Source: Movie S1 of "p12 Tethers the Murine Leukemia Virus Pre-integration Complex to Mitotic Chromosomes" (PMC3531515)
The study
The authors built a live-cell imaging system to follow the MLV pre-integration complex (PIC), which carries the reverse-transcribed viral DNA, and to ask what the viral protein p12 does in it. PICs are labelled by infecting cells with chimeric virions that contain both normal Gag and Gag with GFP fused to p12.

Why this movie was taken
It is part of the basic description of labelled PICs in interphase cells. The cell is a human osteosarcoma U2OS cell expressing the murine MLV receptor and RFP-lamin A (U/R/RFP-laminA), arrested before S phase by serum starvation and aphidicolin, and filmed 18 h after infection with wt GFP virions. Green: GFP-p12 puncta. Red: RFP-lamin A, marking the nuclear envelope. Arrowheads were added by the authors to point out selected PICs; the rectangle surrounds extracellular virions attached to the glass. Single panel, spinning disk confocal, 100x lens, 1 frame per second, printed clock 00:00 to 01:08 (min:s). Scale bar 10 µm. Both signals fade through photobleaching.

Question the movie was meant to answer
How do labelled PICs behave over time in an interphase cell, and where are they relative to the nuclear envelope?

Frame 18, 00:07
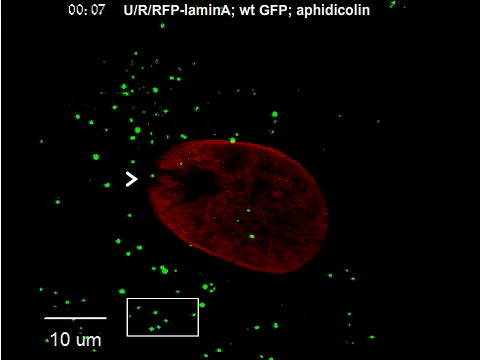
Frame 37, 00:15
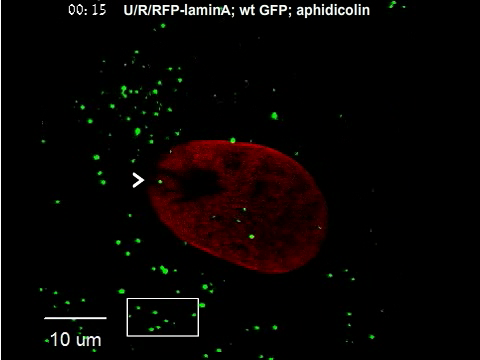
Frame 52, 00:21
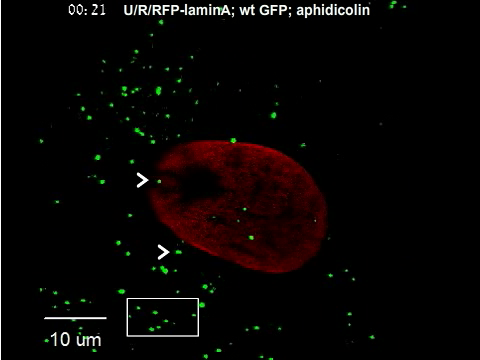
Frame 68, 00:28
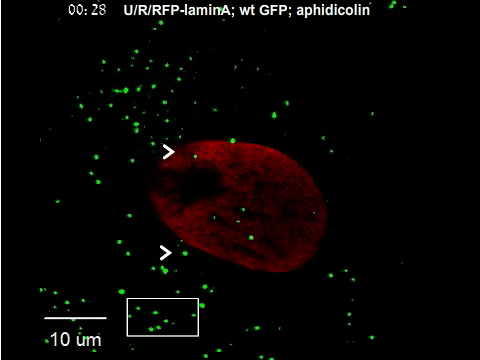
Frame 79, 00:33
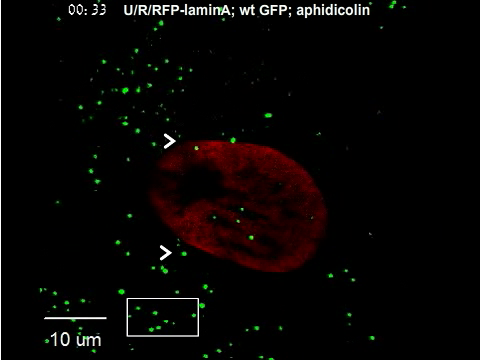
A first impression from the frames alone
Three particles use the same narrow corridor over the nuclear edge at different times, in different directions. Seen: a punctum drifts from the hollow's margin out to the rim at 00:05-00:15. The first arrowed PIC rounds the hollow's margin and leaves over the rim at 00:25-00:37. Another particle enters over the same strip at 00:54-00:59 and follows the hollow's upper margin until 01:06. By eye on the contact sheets, the paths overlap or cross within about 1-2 µm. Inference: a persistent structure, such as perinuclear microtubules pressed into a nuclear groove or an ER or endosome channel, may route particles over the envelope. If so, 'inside the outline' positions would cluster at such routes and could be mistaken for import. With only three tracks beside the most crowded cytoplasm, chance overlap is possible.

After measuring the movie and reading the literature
Three particles do not share one narrow corridor
In one cell, three virus particles moved near the same corner of the nucleus but crossed its edge at spots spread over about 7 micrometres, and only one of the three pairs followed overlapping paths, which is too little to show or exclude a common route.

The test that would settle this, tracking with a filament or membrane label in three dimensions, cannot be done on this single-plane movie. The statistical test I could run is weak: even a deliberately copied path scores only p = 0.06-0.135. What follows rests on geometry in one cell.

Two of three reported movements are solid. The arrowed particle B rounds the lamin-poor hollow at 25-28 s, pauses, and reaches the rim by about 36 s. C comes in from the upper left at 53 s and skirts the hollow until 66 s. A, at 5-16 s, is dim, missing for about three seconds, and may be more than one particle.

The three do not share one narrow corridor. Only one pair of three, A and C, overlaps: 57% of A's path lies within 1 µm of C, in nearly the opposite direction, and they cross the rim 1.8 µm apart. A and B never come within 1 µm, B and C cross at 73°, and B leaves 5-7 µm farther along the rim. For A and C the weak null gives p = 0.17-0.27: neither a common track nor coincidence is shown.

Crowding explains part of the pattern. Eleven of 17 mobile rim tracks are in this sector, and so are all five automatically detected crossings, which come from at most four particles. But two of the five lie in a stretch with only 4% of detections, so crossings do not simply follow density.

The view also changes. Lamin over the hollow and strip fades relative to the rest of the nucleus, and 19 of 28 stationary puncta brighten despite bleaching. That suggests the focal plane sank toward the glass, so A, B and C were seen in different sections. It is an inference: nine puncta do not brighten, among them the brightest stationary spot inside the outline, which was already bright at the start. Which side of the nucleus the moving particles were on is unknown.

The other movies offer no fair repeat. S2B has a clean lamin ring with no visible particle inside, but is drug-treated and sparsely infected; S3 and S4 concern mitosis.

The paper reports directed cytoplasmic movement and no crossing of the intact envelope, and no figure opened plots this movie. The nearest paper, PMC4650138, shows endosomal MLV particles following microtubules in the same cell line, so ordinary transport would suffice, though it was not tested here.

Verdict: real individual movements; no three-particle corridor; one unresolved pair overlap.

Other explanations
1. Two particles (A and C) use one persistent microtubule or groove, 0.15. For: 57% of A within 1 µm of C, rim crossings 1.8 µm apart, near-opposite directions; MLV particles can follow microtubules (PMC4650138). Against: A is intermittent and hand-linked; the overlap is not unusual in a weak null; no tubulin label.
2. One corridor for all three, 0.03. Against: A-B never within 1 µm, B-C steep crossing, rim points spread over 6.8 µm.
3. Endosome or ER channel in a nuclear invagination, 0.05. For: known for HIV-1 (PMC10415338). Against: no lamin-lined tube visible; untested with a membrane marker.
4. A is a linking error, so no A-C overlap exists, 0.10. For: gaps of 3 s and dim detections.
5. Real nuclear entry or exit, 0.02. Against: authors report none; S2B shows no visible interior particle, but is a weak control.

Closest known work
Nearest, opened in passages: PMC4650138, same group and U/R cells. GFP+DiD+ (endosomal) MLV particles move along labelled microtubules, with maximal speeds 0.2-2 µm/s; GFP+DiD- cores did not. Same: directed MLV movement in interphase. Different: early infection, no lamin, no reused nuclear-edge route in the passages read. Left as new: at most one A-C pair overlap, not established.
PMC3531515, opened: source; directed movement only.
PMC10415338, opened in passages: HIV-1-bearing Rab7 endosomes in nuclear invaginations; different virus and a true invagination.
PMC5773500 and PMC3185697: abstracts in search only, parvovirus and adenovirus transport.

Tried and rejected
Path-sliding null: its positive control reaches only p = 0.06-0.135, so non-rejection is not used as evidence for chance. My earlier statement that the overlap is 'no more alike than chance allows' is withdrawn, as is 'artefact'. 'Virions and nuclear puncta brighten in step' was too broad: 9 of 28 do not. The claim that the reader's refutation by crowding was met is withdrawn: 2 of 5 crossings fall in a sparse stretch. Automatic linking of A failed. First S2B count failed, redone with Movie S1 as positive control (133 in-outline of 1841 detections). Virion width and rim sharpness were uninformative. Projections were dominated by arrowheads.

